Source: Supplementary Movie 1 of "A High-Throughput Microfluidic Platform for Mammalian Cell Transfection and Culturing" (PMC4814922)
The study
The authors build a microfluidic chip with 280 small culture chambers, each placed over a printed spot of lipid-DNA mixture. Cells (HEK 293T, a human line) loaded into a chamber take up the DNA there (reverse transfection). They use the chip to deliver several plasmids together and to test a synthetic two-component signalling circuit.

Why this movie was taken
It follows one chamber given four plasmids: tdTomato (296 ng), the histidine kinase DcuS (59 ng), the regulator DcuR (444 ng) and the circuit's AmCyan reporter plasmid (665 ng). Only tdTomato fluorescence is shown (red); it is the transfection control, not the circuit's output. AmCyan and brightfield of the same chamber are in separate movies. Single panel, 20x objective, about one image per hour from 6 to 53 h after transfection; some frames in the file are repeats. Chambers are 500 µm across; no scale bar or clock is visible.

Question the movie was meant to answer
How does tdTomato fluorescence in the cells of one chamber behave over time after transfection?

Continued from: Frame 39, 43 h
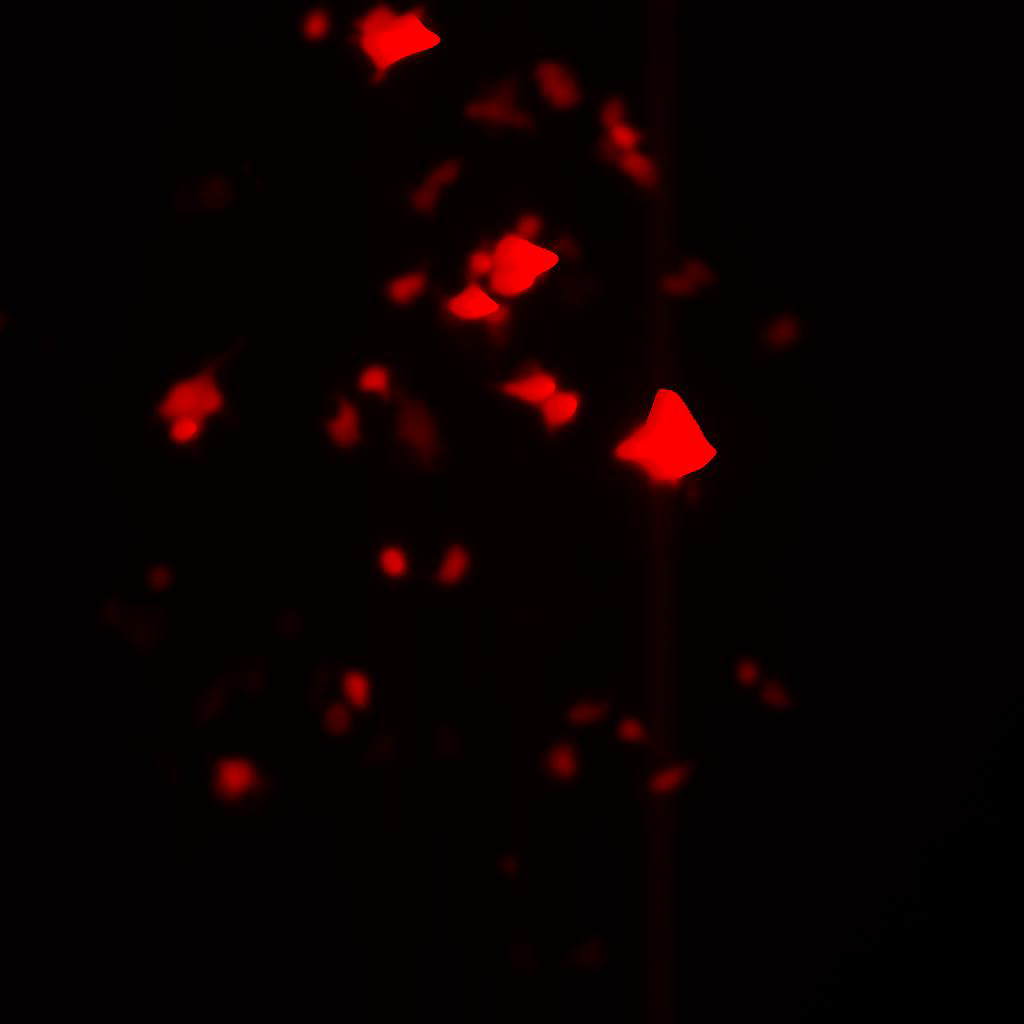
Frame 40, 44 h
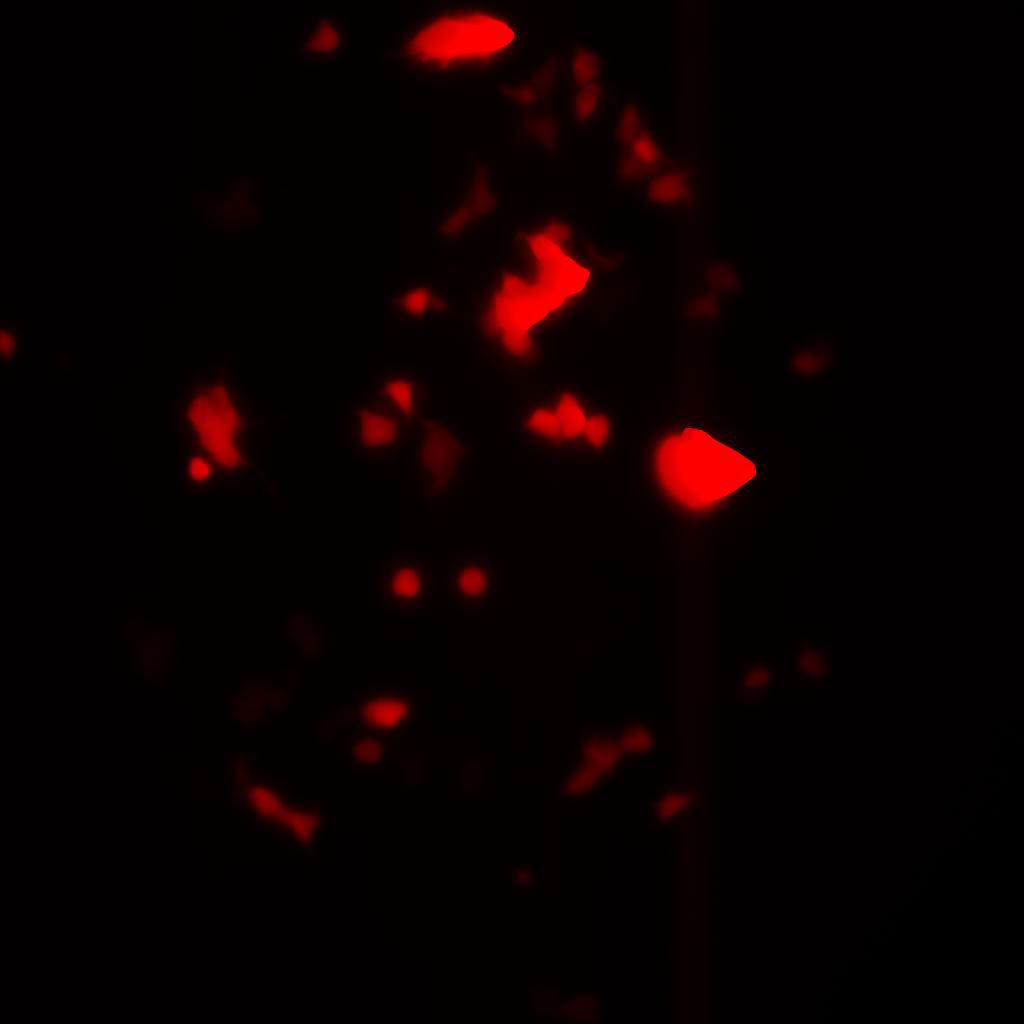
Division and reshaping dominate this step. The lower-left cell that was compact at 43 h is now two dimmer bodies joined by a narrow bridge, so its rounding was probably mitotic; partition and flattening would explain the dimming. A single cell near the upper right likewise becomes two matched bodies. The central sisters become three touching bodies: one may have divided, or a neighbour hidden behind them may have emerged.

In the cluster, the second lobe suspected as a division does not resolve. The brightest member instead stretches into a crescent against its neighbour, which favours spreading or overlap, though clipping hides boundaries. The field's brightest cell withdraws its arms and rounds, either preparing for mitosis or just retracting. The dim round body near the left wall, present only since 41 h, disappears, as a loose cell would.

The chamber itself was disturbed here. The field shifts, bringing more of the left-edge cell into view, and in the brightfield companion much loose, refractile material clears while the cell layer looks flatter and cleaner. Fluid was probably exchanged or the chip handled, which could have washed the loose cell away and altered focus, so the roughly 7% jump in total signal in this one step is not clearly new tdTomato.

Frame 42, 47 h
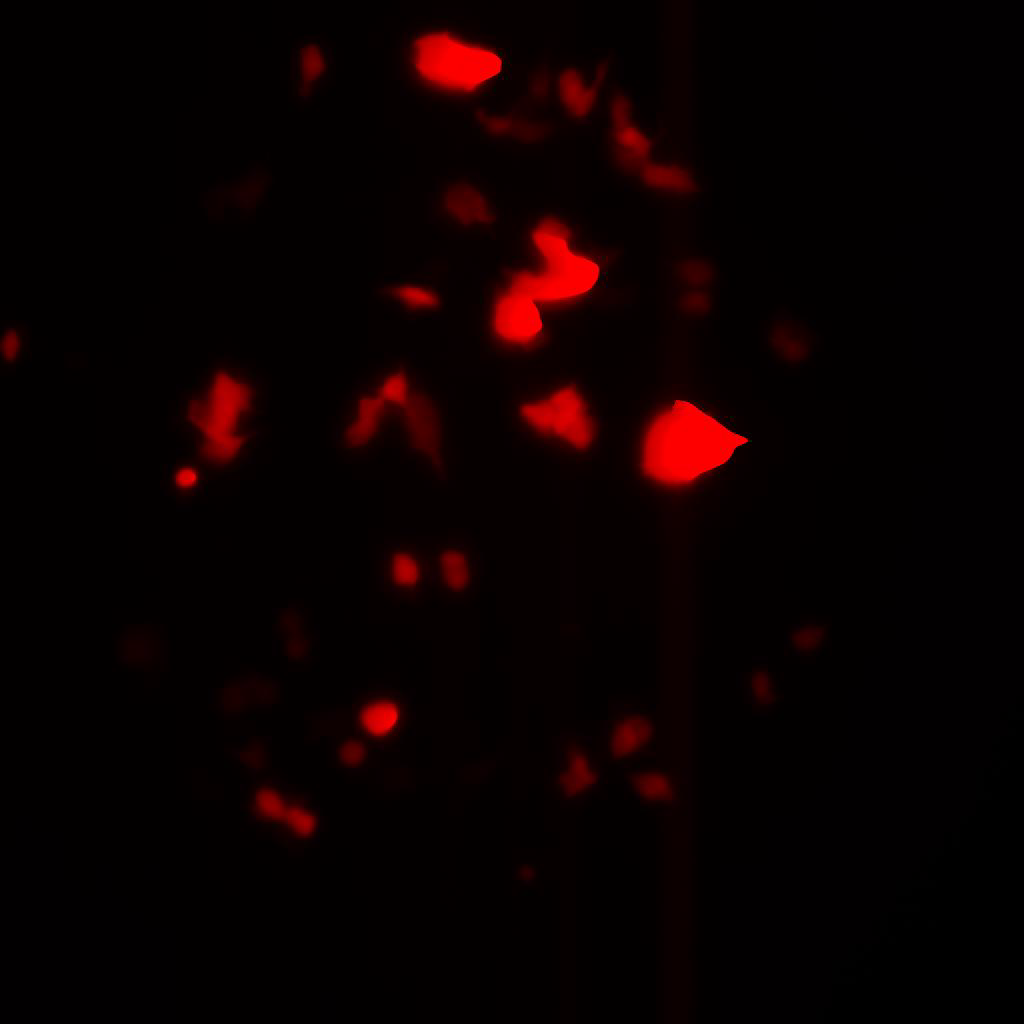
The labelled cells are mainly dividing, separating and respreading, with no clear new expressers. The right-hand cell of the round pair below the centre becomes two dimmer bodies at 46 h that still touch at 47 h, consistent with mitosis sharing out its tdTomato. Its round neighbour does not split. At the lower left, the narrow bridge shortens into two compact, touching bodies, strengthening the case for division there.

In the cluster, the lower end of the crescent pinches off at 46 h and is a compact round body by 47 h. The crescent therefore held at least two cells, probably the stretched neighbour that moved in earlier, though a daughter remains possible behind the clipping. The field's brightest cell has stayed compact since 44 h without cleaving, so its rounding was probably retraction rather than mitosis.

The three central bodies pack tightly, while cells to their left elongate into contact, so adhesion and motility persist. One cell at the lower centre rounds and brightens, partly from thickness, perhaps before mitosis. A faint cell at the bottom edge is lost from view.

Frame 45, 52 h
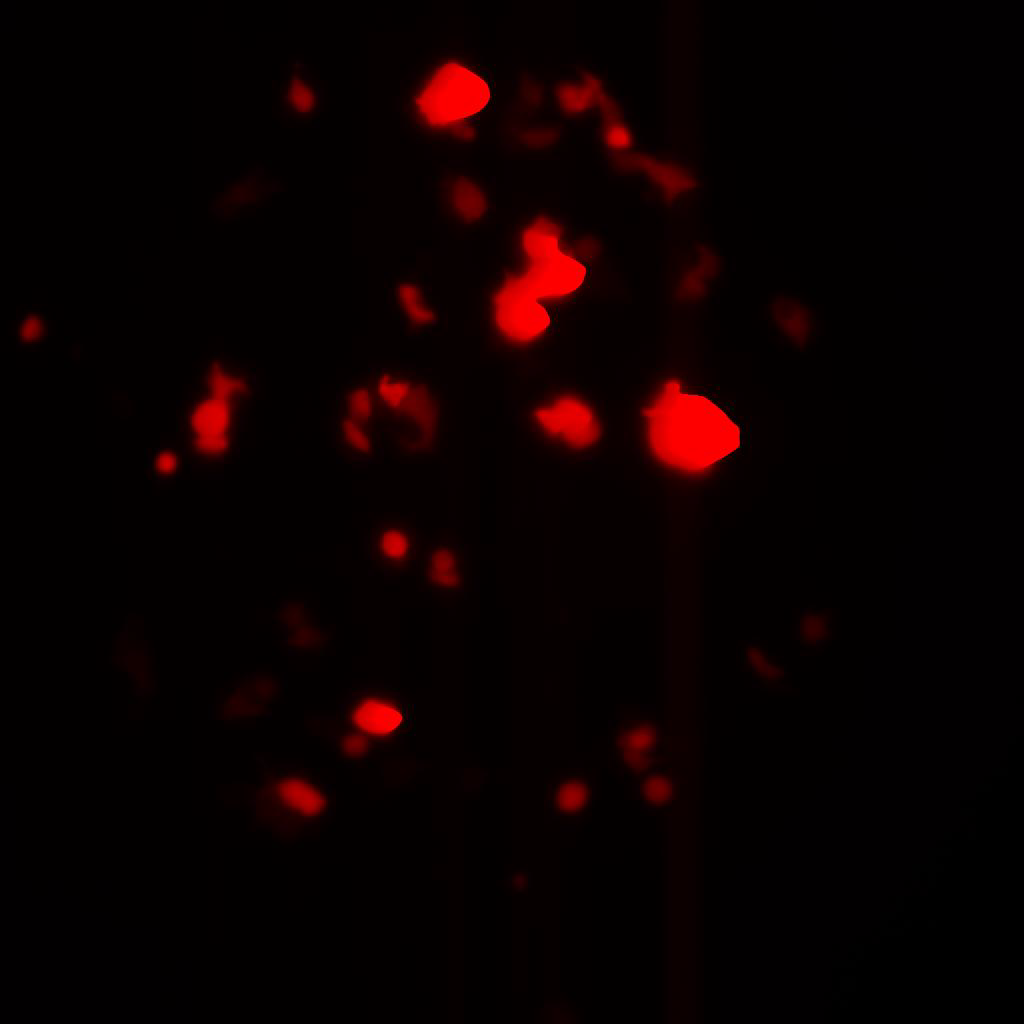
Expression now looks close to steady: the chamber's total signal rises only about 2% from 47 to 52 h, and the labelled cells mostly reshape and occasionally divide, with few new expressers and no clear losses. In the stretched group left of centre, the outer cell becomes two bodies between 49 and 50 h, a probable division that shares out its tdTomato. The small bright cell of that group also looks two-lobed at 50 h but is compact and unresolved at 52 h. In the lower-right group, the upper cell becomes two-lobed by 52 h while both neighbours round up, too early to call mitosis.

Other sisters re-establish contact. The lower-left pair packs into one compact body from 50 h, and the dim pair at the right spreads into a joined form. In the cluster, the round body spreads back against the crescent, and a faint cell beside it is clearer, perhaps from slow accumulation or movement.

The lower-centre cell stays undivided but bright as it elongates, so its earlier rounding was probably not mitotic and tdTomato accumulation is more likely. The brightest cell withdraws its pointed process and grows small knobs, showing that its surface remains dynamic.

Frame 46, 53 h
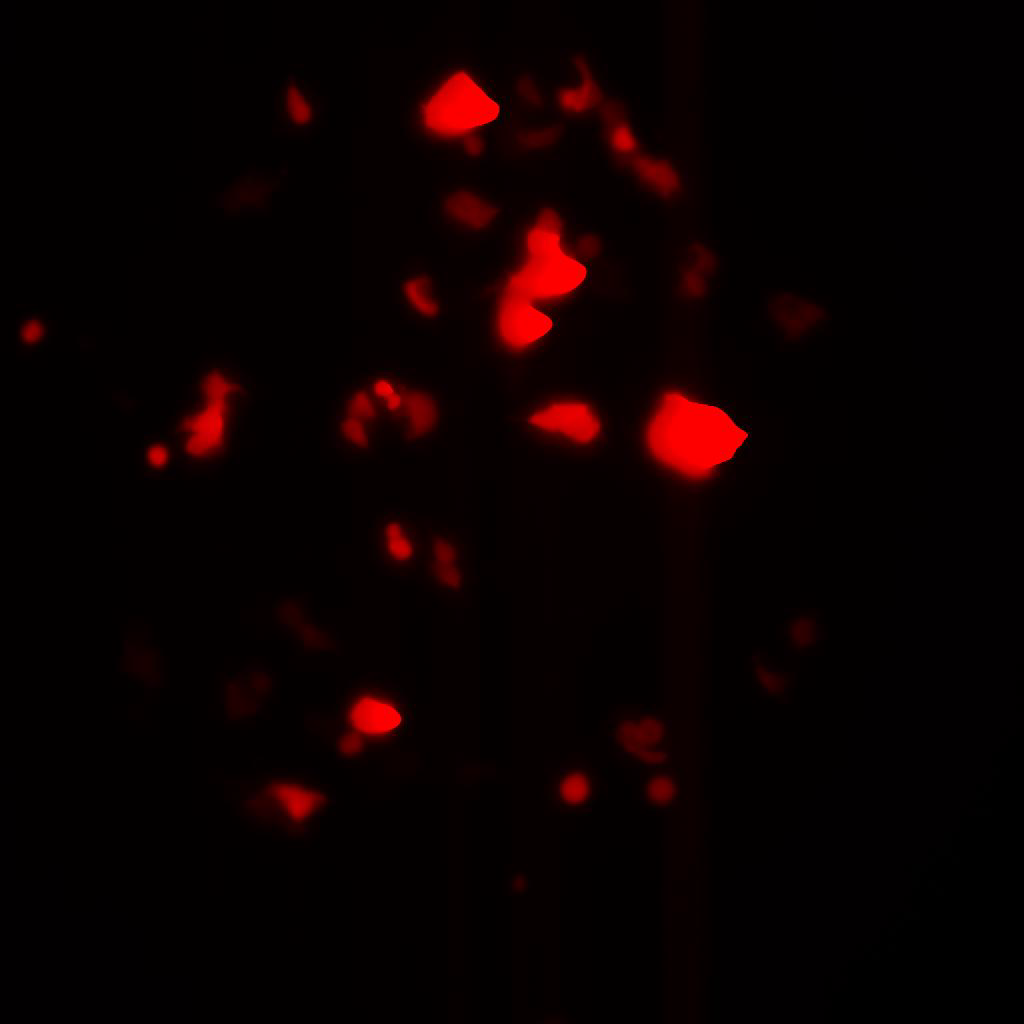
Expression stays near steady state while cells continue to divide and respread. Below the centre, the round cell that had not split when its neighbour did at 46 h now forms two touching, somewhat unequal bodies, probably its own, later division. Its neighbour's daughters draw slightly apart. In the group left of centre, the small bright cell, two-lobed once before at 50 h, again resolves into two compact bodies, either dividing or fragmenting. The two-lobed cell at the lower right flattens into a dim, curled form beside a thin strip, as daughters might when respreading, though two still-round neighbours show no cleavage. The lower-left compact body also spreads, so its dimming need not mean protein loss. The brightest cell resorbs its knobs.

No clear new expressers or losses appear. Since the first note, when about 17 cells were detectable, the labelled bodies have grown to over 40 and their total signal about sixfold, through division, delayed expression and accumulation. Brightness remains very uneven, consistent with different plasmid doses and a stable reporter, though clipping hides the highest levels.

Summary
HEK 293T cells take up lipid-DNA complexes from the printed spot. Plasmid that reaches the nucleus is transcribed, and tdTomato glows once it matures. The movie opens almost dark, with one barely visible cell, and cells then switch on one by one. About 17 are detectable, very unequal, at the image labelled 6 h. At one image per hour that is probably near 20 h; labelled 24 h is then near 32 h and labelled 38 h near 43 h, and the two clocks meet at 53 h. Until labelled 18 h, existing expressers mostly accumulated protein, the central cell about sevenfold. From about labelled 22 h faint cells began to fill, including the broad cell at the left.

Probable division was visible by labelled 18 h and clear by 25-28 h. Repeated divisions, as in the central cell, then spread tdTomato through daughters while synthesis continued. Cells also migrated, rounded and respread, and a few bright ones vanished, at labelled 25-27 h and 40-41 h. The first was rounded and refractile in brightfield, so it probably detached. From 47 h new expressers were few. By 53 h there were over 40 bodies, still very uneven.

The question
The chamber's tdTomato signal rises from almost nothing because cells switch on, accumulate protein and divide. It is fastest in mid-movie, doubling between labelled 24 and 34 h (about 7 h at the hourly rate), then slows: from 44 to 53 h the total gains only about 7%, with bright cells still present.

The movie answers the question partly. Direction, lag and unevenness are clear, but clipped bodies hold more than half of the late signal, so the plateau is tentative. Cell shape, focus and a disturbance of the chamber at 44 h also alter brightness. Unlabelled cells are invisible here; brightfield shows a nearly full cell layer with only a minority glowing, but this movie cannot give transfection efficiency. Circuit output was not shown.

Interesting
1. The brightest cell shows no clear division from its first appearance as one small body to 53 h, although others divide. Heavy plasmid load or expression might arrest it, or it might be polyploid or several overlapping cells. Its clipped tdTomato footprint becomes far larger than its neighbours', but in the companion AmCyan movie, where it is not clipped, it is a single body about a quarter of that area, so glare explains much of the size. I am moderately sure about the lack of division. A nuclear label and shorter exposure would test this.

2. The small cell at the left appears to stay compact or round and bright from labelled 6 to 53 h, too long for ordinary mitosis. It may be poorly attached, arrested, or dead but retaining tdTomato. I am fairly sure of the shape, less of its identity throughout. A viability dye and a mitotic marker would distinguish these. A similar round cell at the lower left vanished at labelled 41 h.

3. Its broad neighbour, barely visible at labelled 24 h, is bright by 38 h, and the pair's total levels off after 44 h. Plasmid may have entered the nucleus late, perhaps at mitosis, since in other human lines expression began only after division [PMC8776997], or expression may simply have built up slowly. The rise is clear, the cause a guess. Labelled plasmid with a nuclear-envelope marker, or blocking the cell cycle, would test it.

